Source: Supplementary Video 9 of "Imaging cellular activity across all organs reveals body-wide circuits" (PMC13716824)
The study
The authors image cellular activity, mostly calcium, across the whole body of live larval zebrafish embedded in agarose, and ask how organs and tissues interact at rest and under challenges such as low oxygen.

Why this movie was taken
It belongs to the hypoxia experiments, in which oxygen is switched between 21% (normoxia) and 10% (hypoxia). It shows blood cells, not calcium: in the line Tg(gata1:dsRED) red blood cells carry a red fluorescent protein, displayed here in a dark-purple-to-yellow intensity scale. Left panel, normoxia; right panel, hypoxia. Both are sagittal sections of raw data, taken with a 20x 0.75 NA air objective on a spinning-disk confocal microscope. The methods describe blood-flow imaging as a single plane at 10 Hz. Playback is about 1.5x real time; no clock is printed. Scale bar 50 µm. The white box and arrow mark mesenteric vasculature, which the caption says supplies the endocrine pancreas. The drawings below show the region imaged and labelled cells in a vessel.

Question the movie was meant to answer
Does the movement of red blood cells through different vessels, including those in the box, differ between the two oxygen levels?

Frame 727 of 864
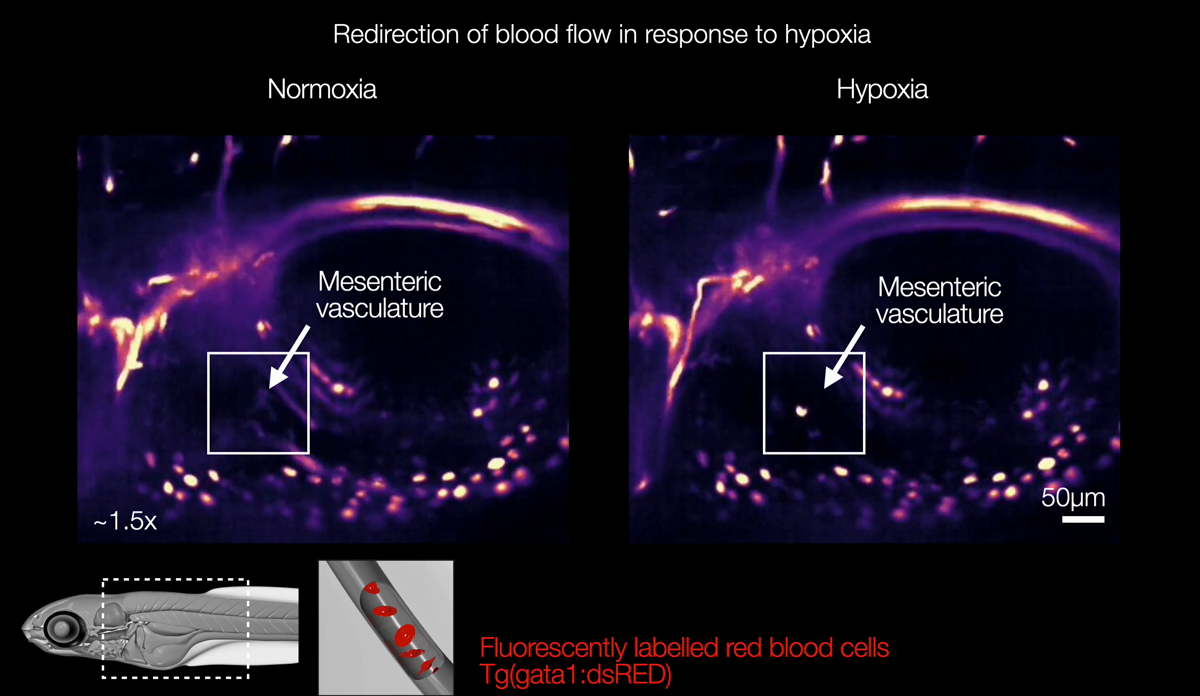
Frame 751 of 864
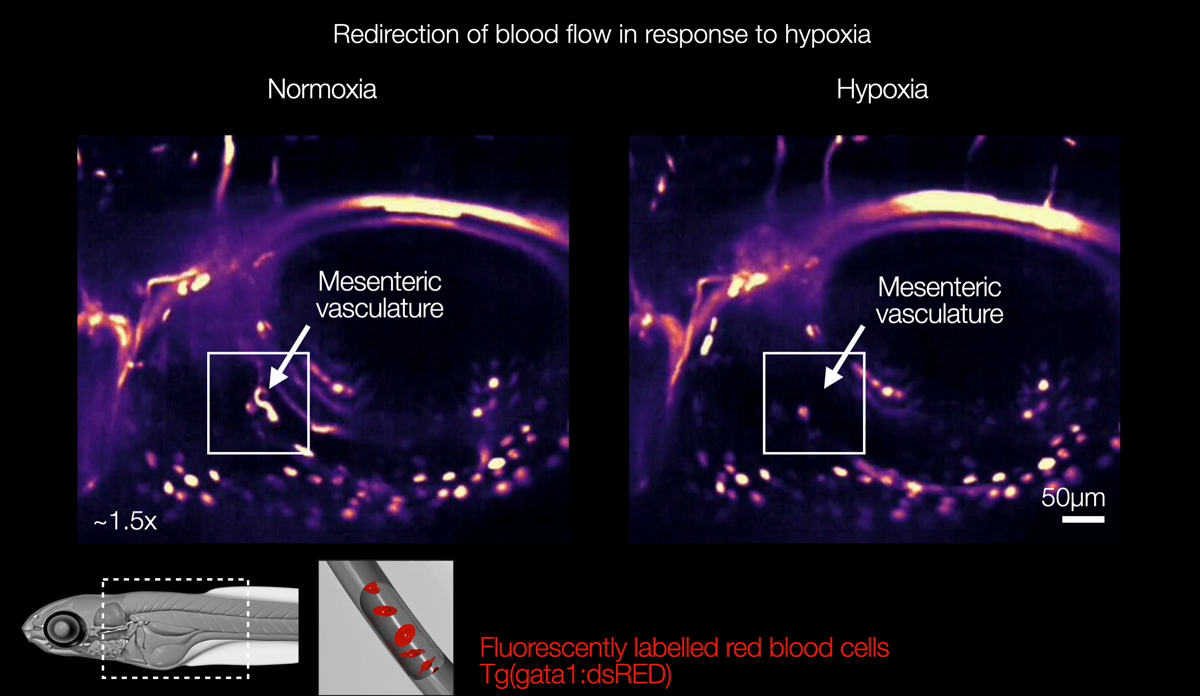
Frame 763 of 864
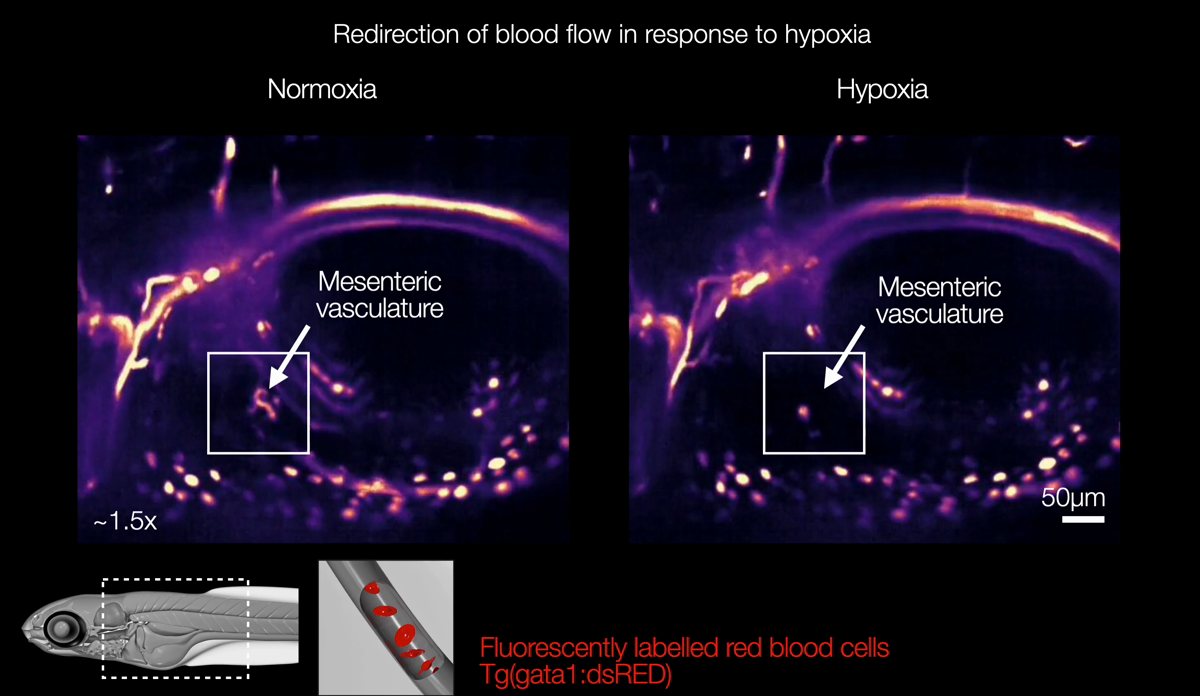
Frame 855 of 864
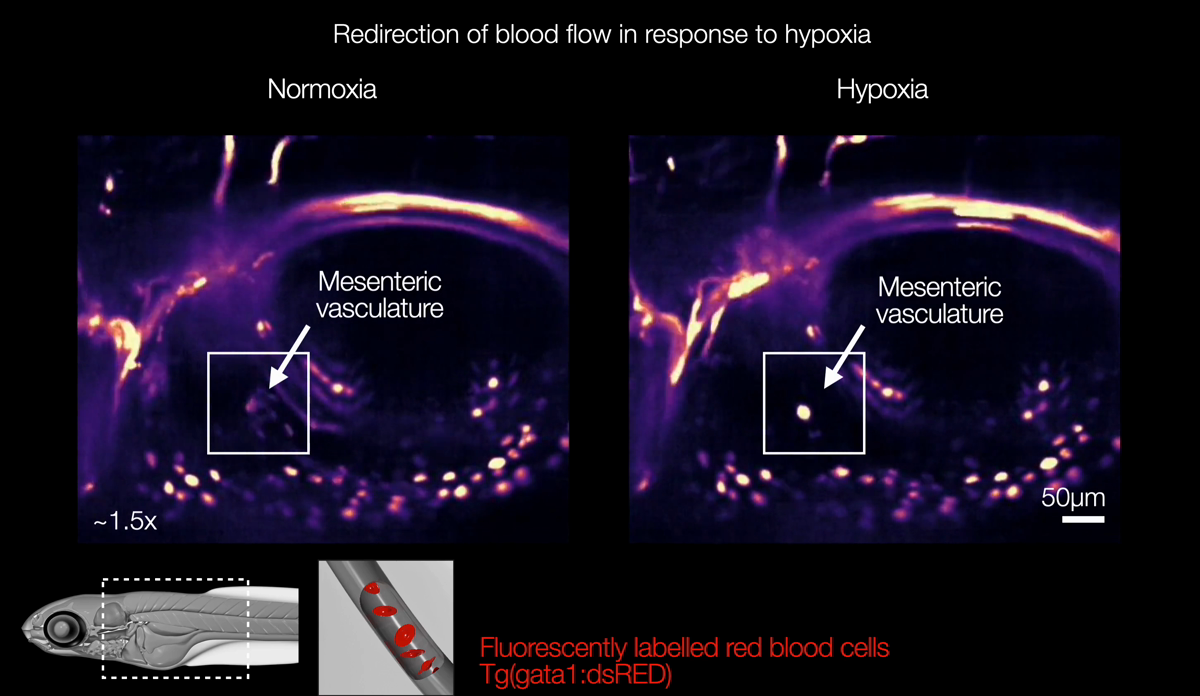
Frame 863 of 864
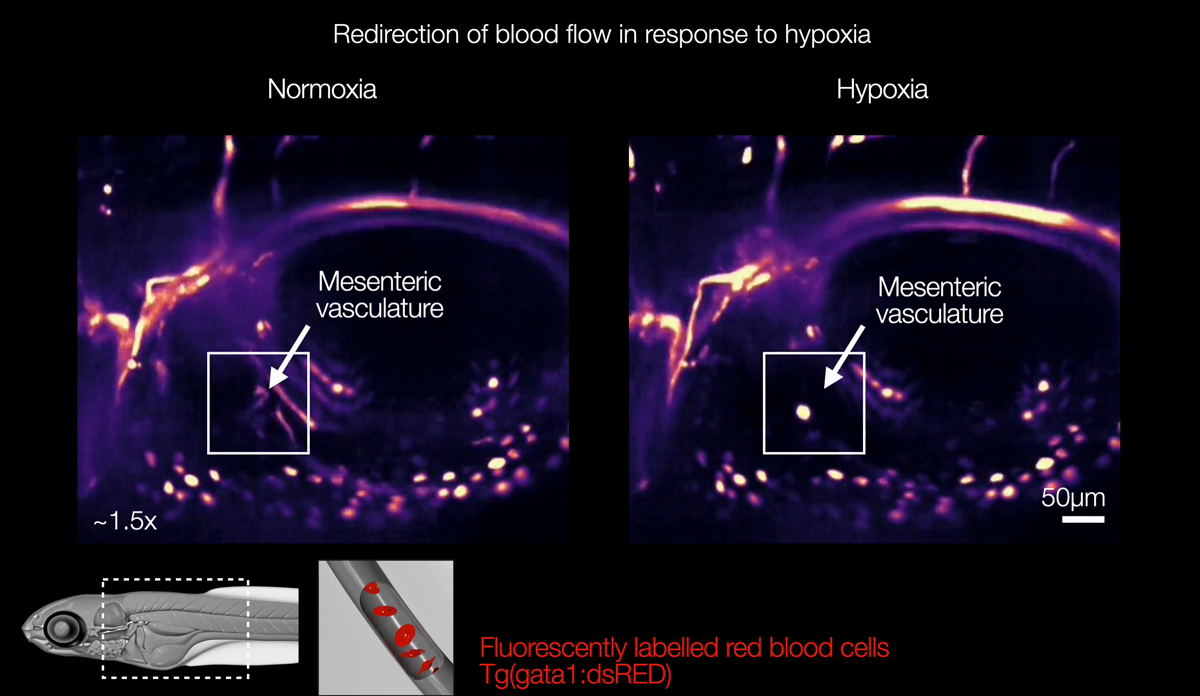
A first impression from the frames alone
Red cells stall repeatedly at the same two bends of a mesenteric loop in hypoxia while trunk blood keeps moving. Seen: at 10% oxygen, cells hold position for about 0.3 s, 0.8 s and 2 s. They occupy the loop's dorsal bend (frames 698 and 719) and a second bend about 20-25 µm farther on (frames 657, 727, 739-801, 821-863). Moves between the two bends take about one exposure. Axial, anterior and intersegmental blood keeps changing meanwhile. In normoxia no loop pattern persists from one exposure to the next. Inference: stop-and-go at fixed sites is more specific than reduced flow alone. It suggests a yield-like threshold, such as a narrowed segment, a contractile cell at the bend, stiff or sticky cells, or driving pressure close to that needed to push a nucleated cell round a bend. The movie cannot choose among these.

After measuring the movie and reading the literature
Low oxygen halts gut red cells at two spots
In one young zebrafish in low oxygen, a few red blood cells stopped for 0.3 to about 2 seconds at the same two spots in a tiny gut vessel loop while blood in the trunk kept moving, which fits the loss of gut blood flow the authors report and does not show that those spots act as valves.

What could not be tested comes first: there is no wall label, no second fish, no reoxygenation and no imaging faster than 10 Hz. The figures showing this experiment (Fig. 4, Extended Data Fig. 11) were not available to open. Cause is therefore inference.

Seen: in the hypoxia panel of one fish, red cells hold in a mesenteric loop. At the dorsal site A, 2 of 3 bright visits are holds (0.3 s, 0.8 s). At site B, 21 µm away, 2 of 7 are (2.0 s, and at least 1.3 s with slow creep); the other visits to B pass or shift. Some frames the first reader listed as stalls (657, 727) belong to moving cells. At higher gain a dim cell rests beside A for about 5 s, then at A for 1.2 s. In 3 of 3 exits from A, a spot appears near B in the next exposure, but only one of these led to a long hold there; identity is inferred.

The contrast with normoxia is clear by pattern: 51 of 94 active hypoxia pairs of loop images are nearly identical, 0 of 117 in normoxia. Axial and anterior vessels show 0 of 148. A peak tracker is less clean: it finds more short recurring peaks in normoxia, some near A and B, probably vessel points that keep refilling. This also means that fixed sites may partly be where the vessel is in focus.

Best explanation, about 65%: the artery upstream is constricted, as the paper measures, and flow through the loop lapses. The adjacent diagonal gut vessel is quiet equally often (44%), and loop motion covaries with it (0.38) but not with the axial vessel (0.02); a weaker link with anterior vessels (0.25) speaks against a strictly local gut rhythm. I withdraw an earlier statement that arriving cells displace waiting ones, because a check shows that the earlier occupant may have stayed. A local narrowing or contractile cell is possible, about 20%, and is favoured by three cells stopping within 5 µm at A, but many passages without a stop count against it. A yield threshold is not shown.

The paper reports the bulk result, near-complete loss of gut flow in hypoxia, and says single cells could not be tracked. The nearest known case I opened is red-cell stalling at constricted sphincters in mouse brain; recurrent short stalls are also known there. What is left is a small new case of a known kind: a few brief holds in one larval zebrafish mesenteric loop.

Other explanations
1. Local narrowing, contractile cell or tight bend holds cells (about 20%). For: repeated site at A; elongated spot at 695-723; holds closer together than random loop points, 1.96 vs 8.6 px, though sites were chosen afterwards and the null ignores focus, branch order and dependence. Against: 5 of 7 bright visits to B and 1 of 3 to A show no hold; one cell seen in the feeder at 811 is followed at 815 by a bright spot at B with no stop at A; the last spot creeps; no wall label.
2. Focus selection, which can act together with any cause (about 60% that it contributes to the fixed-site impression). For: normoxia has recurring peaks too, one near B (38,52) and one near A (47.5,35). Against: hypoxic cells are also seen in the lower arm.
3. Adhesion or stiffening by low oxygen (about 7%). For: dim cell rests about 5 s beside traffic. Against: it and both bright A holds leave; untested directly.
4. Non-circulating cells or display artefact (about 3%). Against: spots arrive and leave; trunk changes every exposure. The dim spot beside A is the weakest case.
Remainder: other causes.

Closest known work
Nearest: PMC6971292 (opened, passages): red cells occasionally stall at a constricted precapillary sphincter in mouse cortex during spreading depression. Same: red-cell stall at a fixed site under constriction. Differs: brain, mouse, other stimulus, sphincter identified. Left as new: brief holds at recurring points in a larval zebrafish mesenteric loop in hypoxia, one fish.
PMC10495839 (opened, passages): mouse cortical stalls mostly last under 8 s and a subset of capillaries stalls repeatedly. Same: brief, recurrent. Differs: resolved by capillary, not by bend; no hypoxia challenge.
PMC10953087 and PMC9057602 (opened, passages): blood cells, mostly neutrophils, lodge near contracted pericytes in brain.
PMC9259887 (opened, passages): optogenetic pericyte stimulation slows red cells in mouse islets.
PMC5747476 (opened, abstract and summary passages): red cells transiently occlude the finest trunk vessels of embryonic zebrafish.
PMC12340613 (not opened, search opening only): capillary stalls cause rapid local hypoxia.
PMC13716824 (source, opened): bulk gut flow loss in hypoxia; no single-cell holds found.

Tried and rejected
Results against my reading: (a) the peak tracker finds more tracks of 3 or more exposures in normoxia than in hypoxia (28 vs 9 at threshold 40; 44 vs 16 at threshold 12); only long tracks separate at threshold 40 (8 or more: 0 vs 4), and not at threshold 12 (5 vs 6). In normoxia these look like refilled vessel points, since whole-pattern correlation gives 0 of 117, but this is inference. (b) The simpler spot linker gives 3 normoxia tracks of 3 exposures, none longer, vs 6 hypoxia tracks of 3-13; the twitch splits the 735-811 hold into two of the six. (c) My first version said a cell at B is displaced when another arrives. Withdrawn: the faint B spot is tracked through 659, and a second peak near B persists after 815, so the earlier occupant may have remained; a saturated blob can also give two peaks. (d) Intersegmental/trunk controls include a few near-identical pairs, and normoxia trunk top-left has 9 of 112. (e) Cardiac spectra showed no convincing peak, so heart rate is not judged. (f) Random-site p value not relied on. Rejected: frozen frames; drift. A first montage used a wrong crop, redone in a check.

